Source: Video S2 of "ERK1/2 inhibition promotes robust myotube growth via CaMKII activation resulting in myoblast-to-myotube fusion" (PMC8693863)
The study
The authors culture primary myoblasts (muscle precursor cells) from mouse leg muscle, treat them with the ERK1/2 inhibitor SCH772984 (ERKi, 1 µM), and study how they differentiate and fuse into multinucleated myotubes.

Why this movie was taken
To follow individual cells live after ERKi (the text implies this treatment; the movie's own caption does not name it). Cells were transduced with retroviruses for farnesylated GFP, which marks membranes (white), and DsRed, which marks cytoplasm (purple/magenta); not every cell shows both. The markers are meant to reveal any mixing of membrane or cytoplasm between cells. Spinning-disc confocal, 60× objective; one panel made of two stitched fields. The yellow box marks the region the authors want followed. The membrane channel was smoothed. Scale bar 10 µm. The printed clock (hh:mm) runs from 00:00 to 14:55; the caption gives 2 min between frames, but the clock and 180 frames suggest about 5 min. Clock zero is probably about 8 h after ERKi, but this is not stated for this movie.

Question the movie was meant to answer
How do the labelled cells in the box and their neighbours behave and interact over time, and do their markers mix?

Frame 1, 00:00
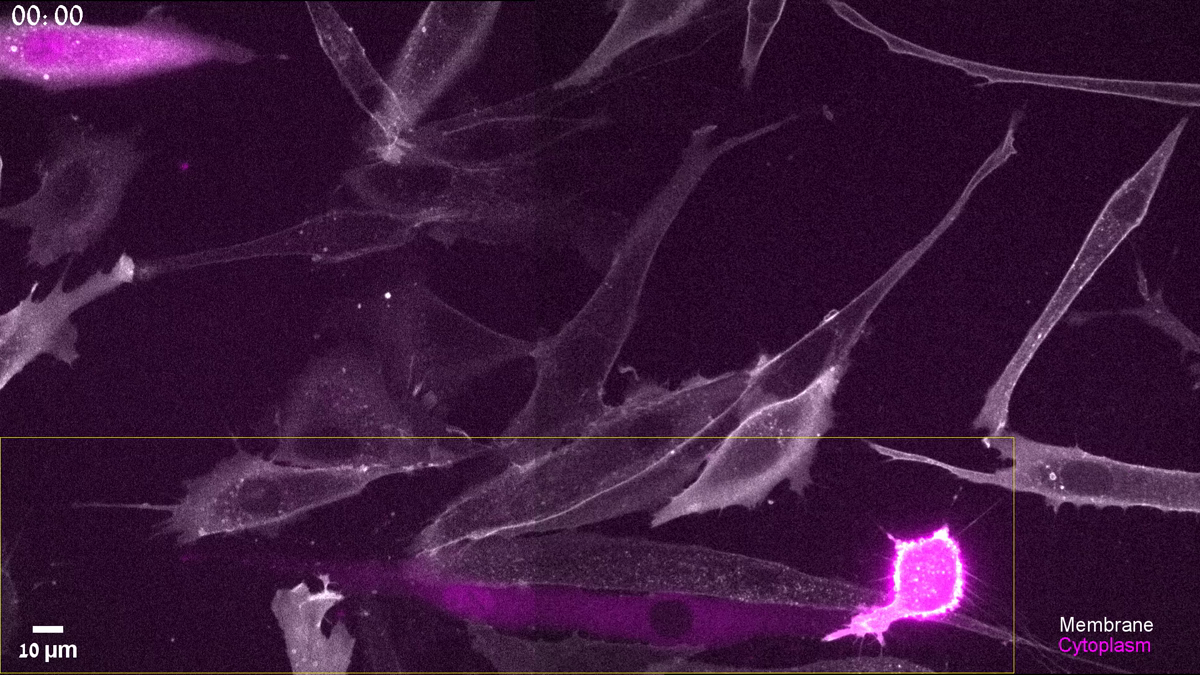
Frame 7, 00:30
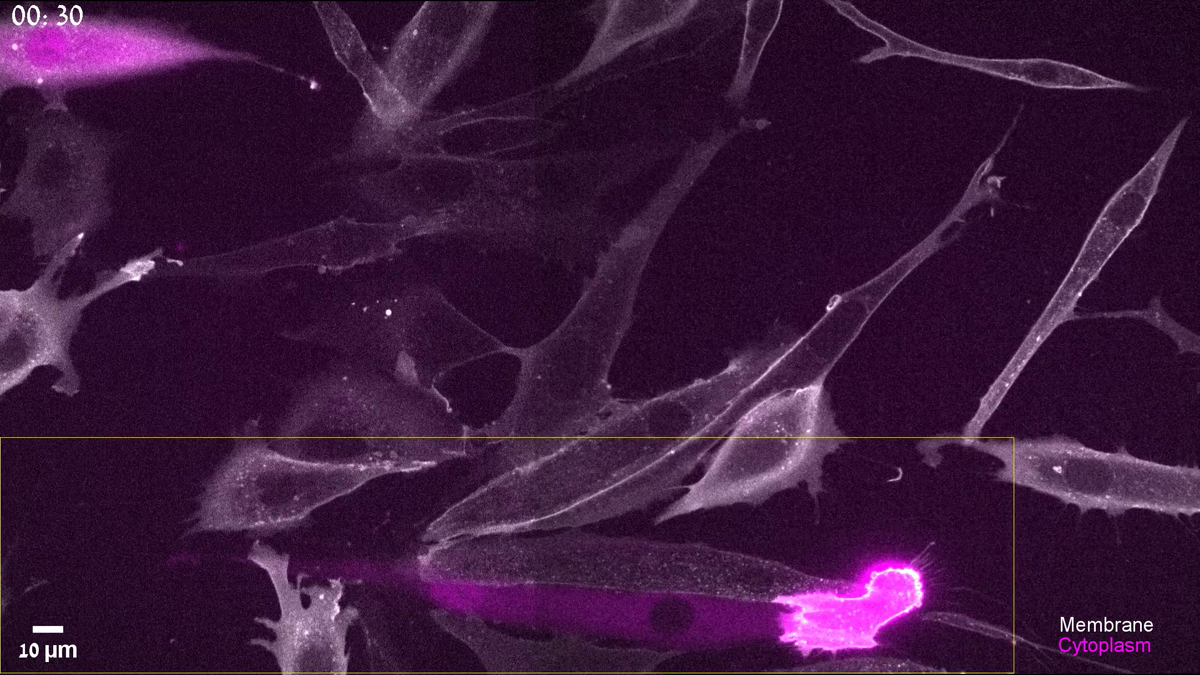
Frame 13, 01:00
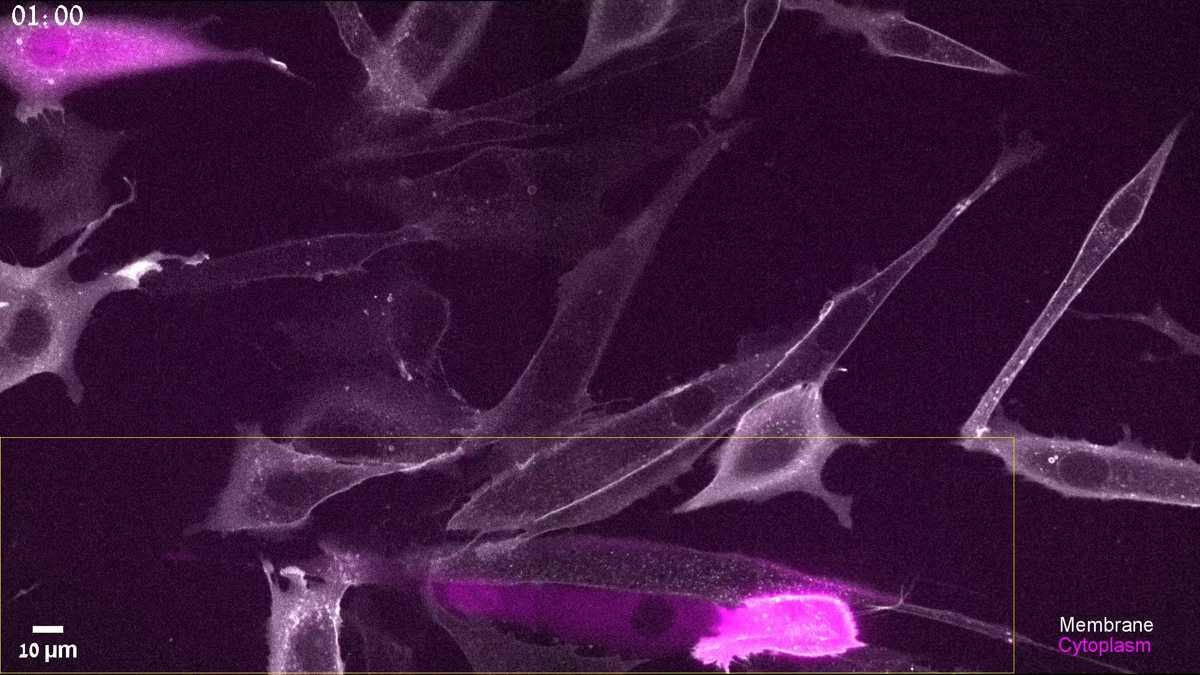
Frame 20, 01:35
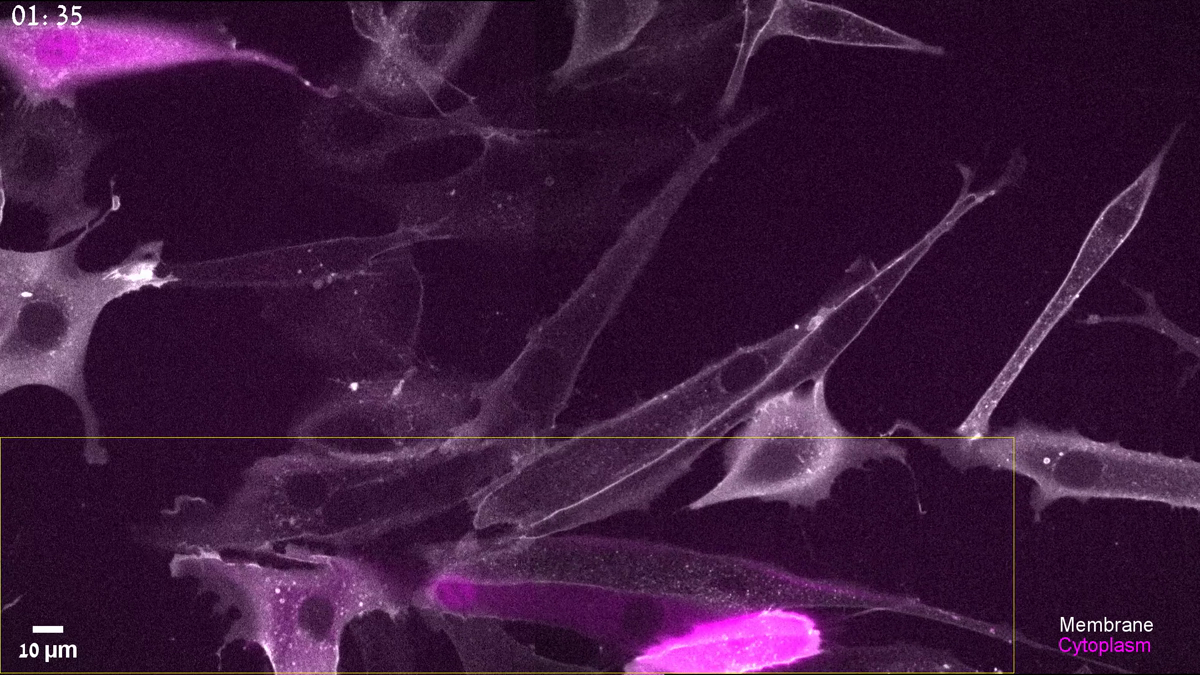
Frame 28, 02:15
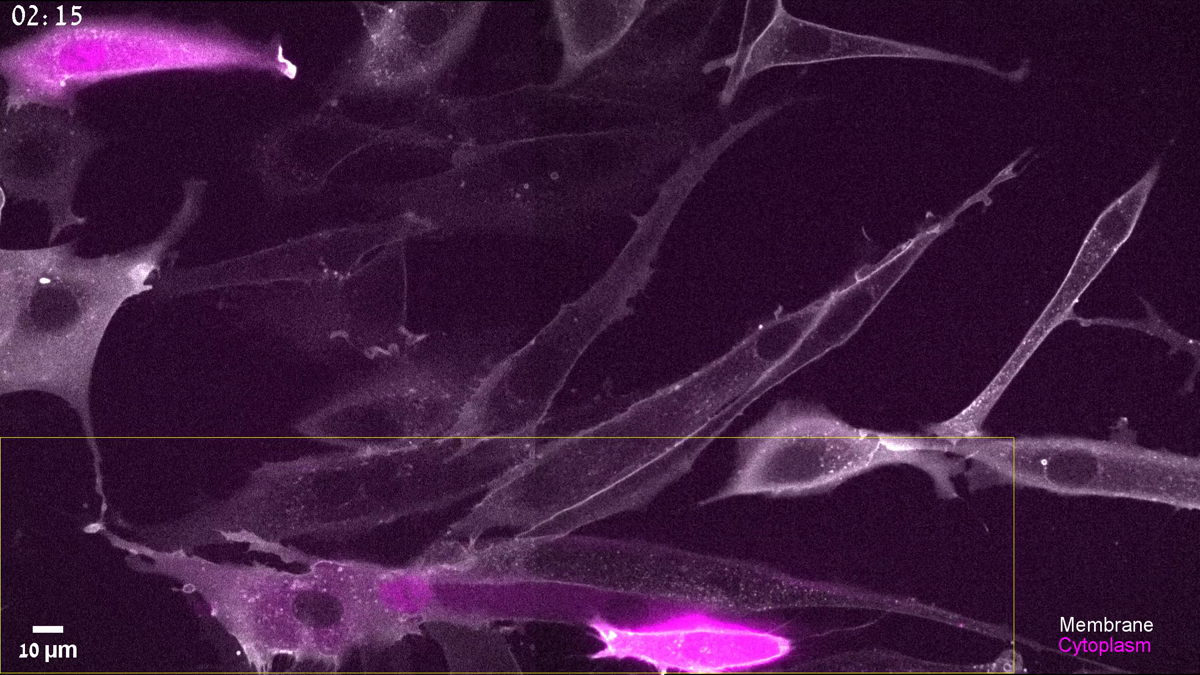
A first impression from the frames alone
One nucleus stays DsRed-rich for 15 h while all other nuclei in the same cytoplasm stay DsRed-poor. The DsRed-rich nucleus is visible from the start and remains distinct through every fusion, although its cytoplasm is shared with about six DsRed-poor nuclei. DsRed is an obligate tetramer and should cross nuclear pores poorly, so a nucleus could keep what it trapped at its last mitosis. If so, the nucleus marks its cell of origin. The clear nucleus beside it in the dim DsRed cell at 00:00 would then mean that cell was already a heterokaryon. Active retention, or a difference in nuclear import or permeability between nuclei, is also possible.

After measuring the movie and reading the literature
One nucleus stays red in a growing myotube
In one growing muscle cell, one of eight numbered nuclei stays full of a red protein for about six hours (not fifteen), while the others look dark in the same red fluid; slow passage of a bulky protein between nucleus and fluid would explain this but was not tested.

The cause is untested: no bleaching, monomer control, lineage label or z-stack exists for this movie, and the evidence is one syncytium.

What is seen is clear. Of eight nuclei the authors number in this myotube, one is filled with DsRed in every one of 180 frames. It has nucleolus-like gaps and is indented by its neighbour, so it is a nucleus rather than a clump or overlying fragment. I measured three of the seven others; all three were darker than the cytoplasm around them. The other four were judged by eye.

Relative to cytoplasm, the red nucleus is about 2.3-fold bright with two nuclei in the cell, 3.2 with three, 4.2 with five and 5.3 with eight or more. This looks like dilution of cytoplasm by each fusion, but that is only partly shown: measured cytoplasm stayed level from two to four nuclei while the red nucleus brightened, and fell only later. Stitching, background shifts and shape change could account for the brightening, and an unfused DsRed cell also brightened, but selective accumulation remains possible. Nucleus 3's ratio also doubled, from 0.30 to 0.61; blur and falling cytoplasm may explain it, yet slow filling is not excluded.

The time in the finding is wrong. Video S4 is the same event with a two-minute clock and matches frame for frame; caption and Figure 2 agree. The span is about six hours.

The best explanation is ordinary: DsRed is a tetramer of about 110 kDa (established knowledge), and passive passage through nuclear pores is slow above roughly 40-60 kDa. A nucleus from a DsRed cell keeps its content, while nuclei from unlabelled cells hardly fill. The one readable unfused DsRed cell does have a bright nucleus; two others could not be read. Loading at the last division is possible, since cells were replated after transduction, but no division was seen, and a starting ratio near two suggests early entry or binding may contribute.

Figure 2B shows the pink nucleus and calls the starting cell binucleated; the text I read does not discuss the difference. Mixed parentage is my inference. The nearest result I opened is binucleate yeast, where two labelled checkpoint proteins stay in one nucleus. What is left as new is a single example, in a mouse myotube, with a non-targeted label. Separate bleaching of nucleus and cytoplasm would decide between slow exchange and active retention.

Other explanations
1) Entry before tetramer assembly, or binding inside the nucleus, then trapping (0.35; can coexist with slow exchange): fits the starting ratio near 2; against it, nuclei 2, 3 and 5 stay dark, though nucleus 3's late ratio rise leaves slow filling possible. 2) Nucleus-specific import or retention (0.15): fits nucleus 1 brightening while cytoplasm stays level; against, the unfused DsRed nucleus also brightened (151 to about 188, with clipping) along with its cytoplasm, so part of the rise may be imaging. Not excluded. 3) Leaky envelope in nucleus 1 (under 0.03): leak predicts equality, not enrichment. 4) Aggregate, engulfed fragment or overlying cell (under 0.03): holes and indentation argue against; no z-stack. 5) Bleed-through or clipping (under 0.02): R-G signal, no saturation. 6) Nucleus 2 came from a DsRed cell that had not divided since expression (0.2): would undo mixed origin, not the barrier.

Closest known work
Nearest opened: PMC6602339, binucleate yeast zygotes in which Mad1-GFP and Bub1-GFP stay in one nucleus of a shared cytoplasm. Same logic; differs in organism and in using native nuclear proteins. PMC9437005 (opened): size-dependent passive pore barrier; no syncytia. PMC8786303 (opened): review; large cytoplasmic components are excluded at mitotic exit, partly in tension with mitotic loading. PMC2678115 (opened): DsRed variants as tetrameric whole-cell labels; nothing on nuclear exchange in the passages read. PMC2788420 (abstract only): non-muscle nuclei bind centrosome proteins after fusion with myoblasts, the opposite outcome for another protein class. LEFT AS NEW: one example of a non-targeted DsRed label staying in one nucleus through serial myoblast fusions; not found in ten searches of titles and abstracts.

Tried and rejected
Absolute nuclear rise read as import: not accepted (seam, background, shape), but kept as a live rival. Nucleus 3's late ratio rise read as import: not separable from blur and falling cytoplasm. A clean dilution series: rejected, because cytoplasm is level from 2 to 4 nuclei. Further cases in Video S1: nuclei unresolved. Two more unfused DsRed cells as controls: nucleus not readable. 15-h duration: rejected by frame matching.

